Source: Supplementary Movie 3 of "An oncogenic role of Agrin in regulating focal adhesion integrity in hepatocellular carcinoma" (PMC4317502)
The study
The authors study Agrin, a proteoglycan found at the cell surface and secreted, in human hepatocellular carcinoma cells. They compare control cells with cells in which Agrin is knocked down by shRNA, with or without added soluble Agrin.

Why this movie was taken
By its caption, it is the control of a set of three: MHCC-LM3 cells expressing paxillin-GFP (paxillin is a focal adhesion component), trypsinized, plated on fibronectin and imaged live from 3 h after plating, for 7 min at 1 min intervals; black arrows should mark focal adhesions. The file has 7 frames, which fits. However, the two frames checked are grey, look like differential interference contrast, and show no evident GFP signal or arrows. The file may therefore be only the transmitted-light view, or another movie of the paper (Movies 1 and 2 are contrast movies of control and Agrin shRNA MHCC-LM3 cells, on membrane protrusions). Treatment and timing are thus unsure. Single panel; no clock or scale bar seen.

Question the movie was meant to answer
What do focal adhesions look like in control cells on fibronectin, and do they change over a few minutes?

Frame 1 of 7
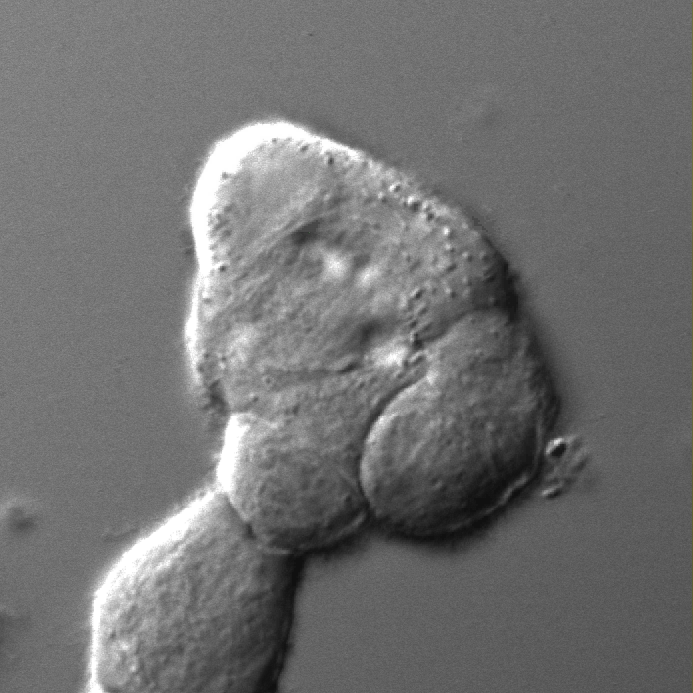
This small island of hepatocellular carcinoma cells, presumably MHCC-LM3, is attached and unevenly spread while its members keep contact with one another. On a matrix such as fibronectin, integrins recruit talin, paxillin and FAK into focal adhesions. These couple actin to the substrate, so that polymerization can push the membrane forward and myosin can pull against the anchor. In liver cancer cells Agrin is reported to keep focal adhesions intact and to support invadopodia, the actin-rich invasive protrusions (PMC5836077). Whether these cells are control or Agrin-depleted is open: the view resembles the paper's contrast movie on membrane protrusions, not its paxillin-GFP movies, so the substrate and timing in the caption may not apply either.

The largest unit, one cell or possibly two closely joined, looks most spread: its free margin bulges away from its neighbours, and behind the edge lies a smooth zone that excludes most organelles, as an actin-rich lamella would. Oblique parallel streaks through its body are probably actin bundles under tension, which would imply anchorage at their ends. Small granules, perhaps lipid droplets or endosomes, gather near the free border. Two neighbours remain domed and pressed against it along sharp boundaries, and a fourth cell joins the island at a narrow contact.

Contrast here comes from optical-path gradients, so the glowing edge need not be a ruffle, and paxillin, hence the adhesions themselves, cannot be seen.

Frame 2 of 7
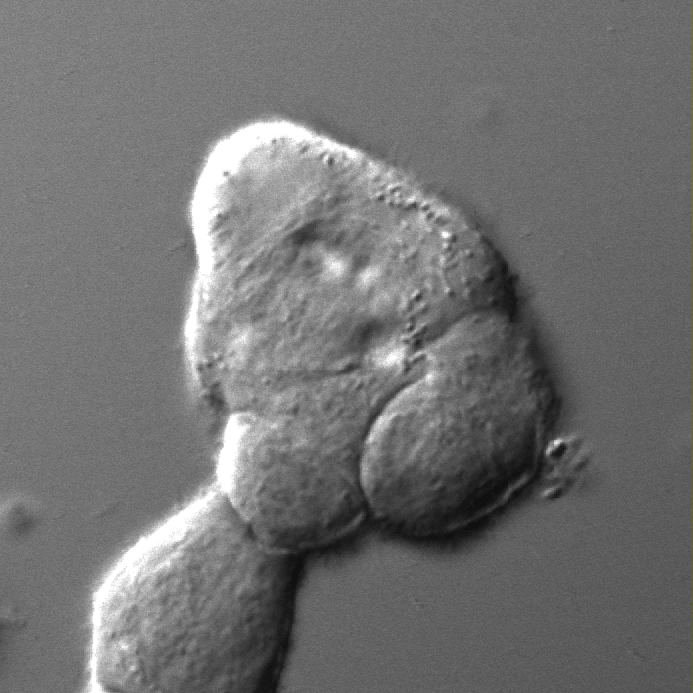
The large spread cell holds its shape over this interval while organelles beneath its free border rearrange slightly. The interval is a minute if the caption applies, but more likely about twelve seconds, as in the companion contrast movie. The margin moves by well under one per cent of the cell's length, and the oblique streaks and boundaries with the domed neighbours stay in place, so protrusion and retraction are either balanced or too slow to show here. Persistent streaks fit actin bundles held under tension by stable anchorage, though they do not reveal whether individual adhesions are turning over.

The granules are more mobile, but most make only small steps. Along the free border opposite the streaked side they now read as a tighter, beaded arc just inside the edge, whereas the group beside the rounded neighbour keeps its position. Nearly all can be followed from one frame to the next; about a quarter of them shift by more than one per cent of the cell's length, in no common direction. Short motor runs on microtubules or jostling fit this better than a steady inward flow of actin. Fewer granules are distinct near the opposite margin, but a slight focus change could explain that.

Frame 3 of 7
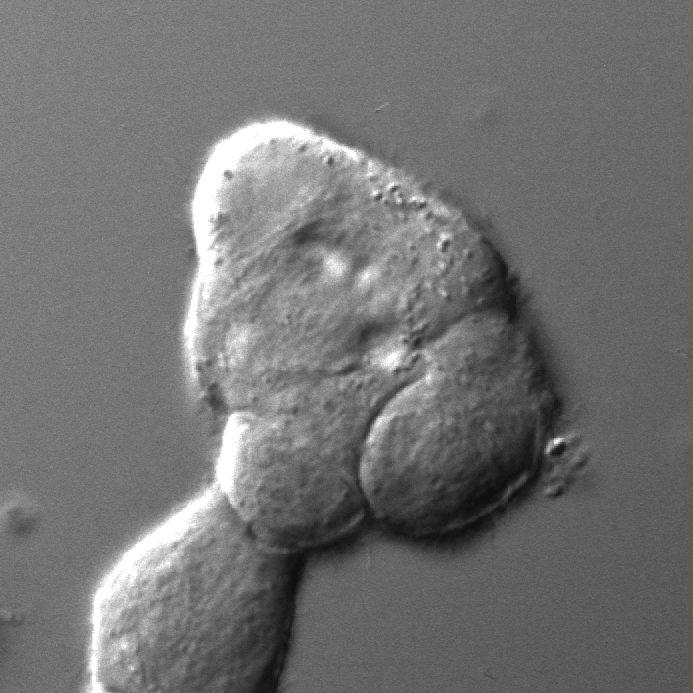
The large cell keeps its granules moving locally while its attached outline holds. Most of the beaded arc noted in the last frame is still there: the same granules lie in nearly the same order just behind the edge, so the arc lasts longer than one interval. What loosens is the string that continued from it toward the rounded neighbour, where one large bright body and a few separate granules remain. Short motor runs on microtubules, or passive jostling, would explain this better than steady inward actin flow, which should carry the granules away from the margin together; instead about a third take visible steps and the rest hardly move. Granules bordering the smooth lobe barely shift, perhaps because denser cortical actin confines them.

The oblique streaks and the relief features in mid-cell, possibly nucleoli, also keep their places, so the cell body is not advancing, as expected if tension and anchorage are balanced. Fine hair-like projections fringe the granule-rich flank, perhaps filopodia or retraction fibres. The neighbours and their contacts are unchanged.

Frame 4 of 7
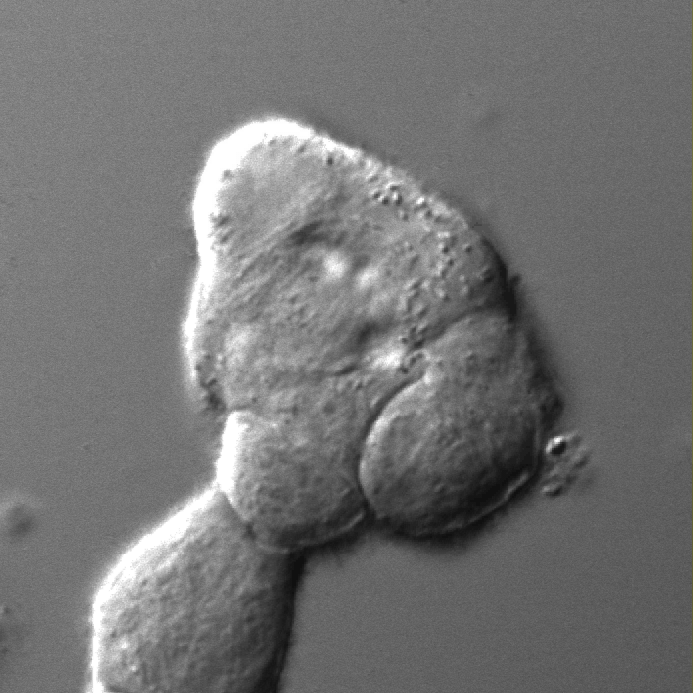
The lobe of the large cell edges forward while the tension-bearing framework behind it stays in place. Its tip moves out by a little under one per cent of the cell's length, and the side of the lobe draws in by a smaller amount, while the neighbours' outlines hold. So the lobe is probably protruding slowly at its tip, with actin polymerization slightly ahead of retraction there. The step is close to the smallest that can be told apart. The oblique streaks hold the same angle and position but stand out slightly more clearly, and short marks with a similar slant show just inside the indented margin beside the smooth lobe, where they were already present at the start. If the streaks are actin bundles, these marks could be where they reach the edge and pull on anchorage sites, but they could equally be elongated organelles or folds. New assembly cannot be claimed.

Along the opposite flank the compact group of granules consists mostly of the former arc's members, in nearly the same places, and the large bright body farther along now resolves into at least two granules. With no shared direction, this again favours short motor runs or jostling over bulk inward flow. Cell contacts stay put.

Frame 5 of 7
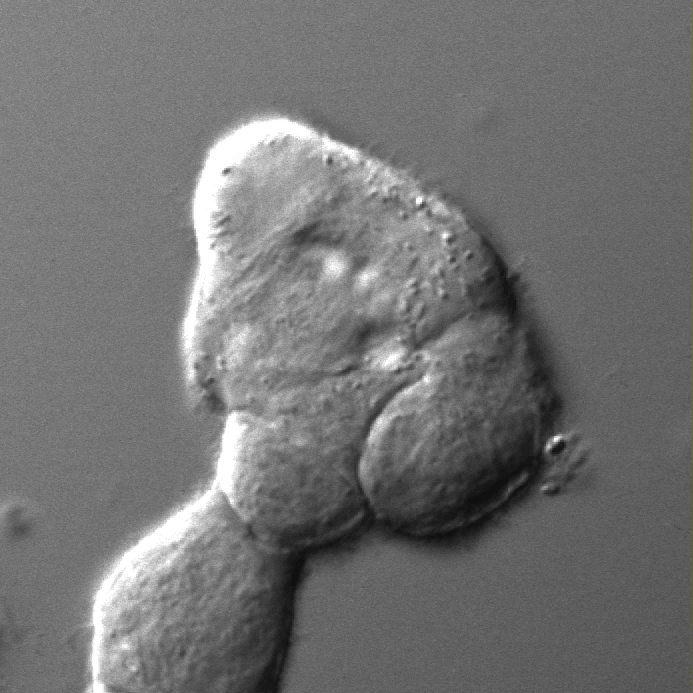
The large cell keeps its anchored shape while some granules along its free flank fade without scattering. The compact group from the last frame is now faint and one granule near the border stands out, yet nearly every granule can still be found close to its former place, and this is the interval with the least granule movement. Motor transport along the flank is therefore an unlikely cause; the granules more probably shifted in depth and left the focal plane. The small cluster at the junction with the domed neighbour has also thinned. The domed cells keep their sharpness, so a large focus change of the whole field is unlikely.

The short slanted marks by the indented margin persist as a row of separate, parallel bars. They may be actin bundle ends, membrane folds or elongated organelles, and without paxillin signal they cannot be called focal adhesions. Fine hairs fringing the granule-rich flank are clear here; with no edge advance behind them, they fit retraction fibres or standing filopodia rather than active spreading. Cell contacts are unchanged.

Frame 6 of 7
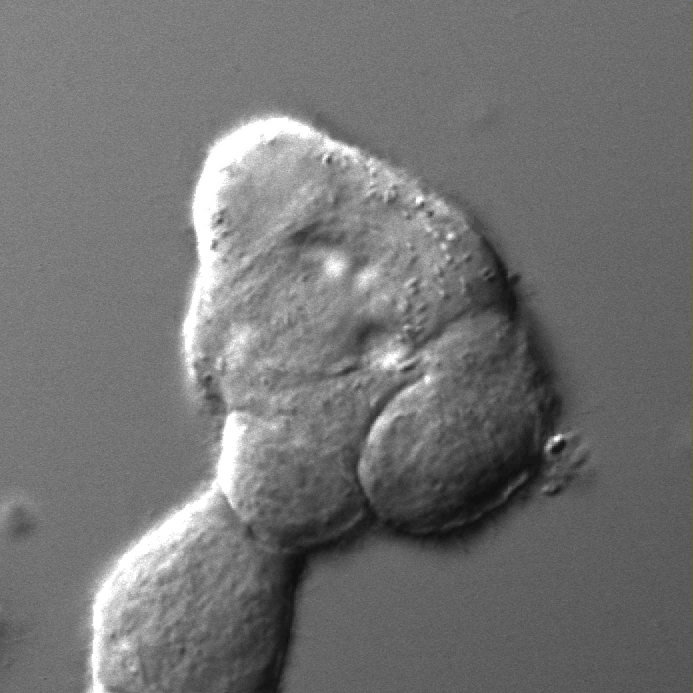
The large cell stays anchored while the tip of its lobe creeps forward again, by about half a per cent of the cell's length; the side of the lobe stays nearly still. With the neighbours' outlines steady, slow protrusion at the tip is the likeliest reading. The granules beneath the free flank remain faint and mostly where they were: the prominent granule near the border holds its place, the former compact group stays dim, and the column leading to the junction with the domed neighbour shows only a few distinct bodies. Local motor runs or jostling continue at the earlier pace, without a common direction. The granules have not come back into view, so nothing points to a return of the focal plane into the cytoplasm.

By the indented margin, the row of slanted bars has given way to a few rounder, granule-like bodies in the same stretch of border. The bars may therefore have been elongated organelles or membrane folds, and their change in shape cannot be taken as adhesion disassembly. The lone granule at the border of the smooth lobe is indistinct, but a faint slanted fleck remains near its site, so it probably did not travel away. Cell contacts hold.

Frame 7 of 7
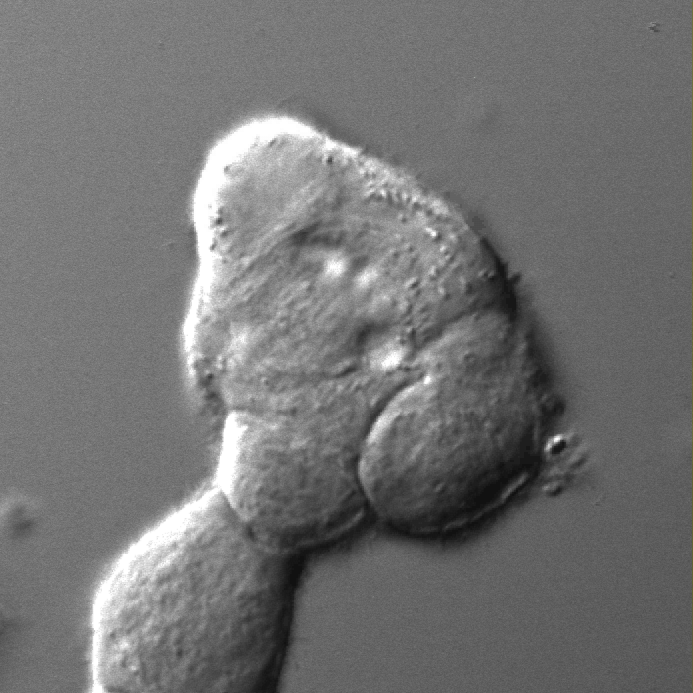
The large cell keeps its contacts while small granules line up again behind the free flank, in a crowded, beaded band set slightly inward from the edge. One frame ago the same stretch held a faint group and a few separate granules. Most can still be matched across the interval with small steps, so the band probably forms by short local moves and by small bodies coming into focus, not by granules arriving from elsewhere: their number in this region is unchanged. A similar arc was present early in the movie, so the granules may tend to lie along a fixed line, perhaps where microtubule tracks meet denser peripheral actin, but a standing population that drifts in and out of focus would look the same.

The lone granule is again distinct at the border of the smooth lobe, near its former place, and the rounder bodies at the indented margin persist.

The lobe tip does not advance further in this step. Over the seven frames it has moved out by about two per cent of the cell's length, while the side of the lobe drew in by about one per cent, so the edge is slowly remodelled as the streaks and contacts persist. That fits stable anchorage with slow protrusion, but without visible paxillin, focal adhesion turnover remains untested.

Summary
On fibronectin, integrins recruit talin, paxillin and FAK into focal adhesions that link actin to the matrix, letting a cell spread by polymerization and resist its own myosin pull. Here a small island of hepatocellular carcinoma cells, presumably MHCC-LM3, stayed attached while its edge and organelles changed slightly. The caption would give about six minutes between frames 1 and 7. However, the movie matches the paper's companion contrast movie, whose clock runs at 11.7 s per frame, and its granules move by similar steps; about 70 seconds is therefore more likely. The large spread unit, possibly two joined cells, kept its oblique streaks and its junctions with the domed neighbours. Its lobe did not stand still: the tip moved out by about two per cent of the unit's length between frames 1 and 6, then paused, while the side of the lobe drew in by about one per cent. Granules behind the free flank formed a beaded arc (frame 2) that largely persisted (frame 3) and read as a compact group (frame 4), faded in place (frames 5 and 6), and appeared as a crowded band of small bodies (frame 7). Their number there hardly changed and most took only small steps without a common direction, so short motor runs, jostling and movement in depth explain them better than bulk flow.

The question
This movie does not answer it. Focal adhesions cannot be identified, because no paxillin-GFP signal or arrows appear in any frame and interference contrast shows optical-path gradients rather than adhesion proteins. The file probably belongs to the pair on membrane protrusions. Whether these cells are control or Agrin-depleted is open: if the files are shifted by one place they are depleted, and the scarcity of protrusions here, against the arrowed protrusions of the companion movie, would fit Agrin's reported support of invadopodia (PMC5836077). That is a guess from two movies. The control paxillin view is probably the file labelled Movie 1, where bright paxillin patches at the cell border mostly persist over six minutes while the arrowed one shrinks by roughly a third. In the present movie, indirect evidence is limited: the streaks persist and the outline changes little, which fits stable anchorage, yet individual adhesions could turn over beneath it. The slanted marks at the indented margin, present from the start and rounder from frame 6, cannot stand in for adhesions.

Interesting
First, the lobe tip creeps outward while its side draws in, so the edge is slowly reshaped above a steady framework. The shift is small but exceeds that of the neighbours' outlines; a focus change could contribute. Longer imaging with a membrane label and LifeAct, with and without Arp2/3 inhibition, would test whether it is actin-driven protrusion.

Second, the smooth lobe holds few granules, mostly along its borders, in every frame, while the opposite flank is rich in them, often lying in a line behind the edge. The lobe may be a polarized, actin-dense lamella, and the line may mark where microtubule tracks meet peripheral actin. The asymmetry is clear, but its cause is uncertain. Tracking lipid droplets and endosomes in fast z-stacks with actin and microtubule labels, with and without nocodazole, would separate real gathering from changes of focus.

Third, neighbours in contact differ in shape: one unit is spread while others stay domed throughout. They may differ in matrix adhesion, in cell-cell tension or in time since attachment; domed cells might also be preparing to divide. The difference is clear, the explanation speculative. Hours-long imaging with DNA, paxillin and E-cadherin markers, plus traction force microscopy, would separate these.

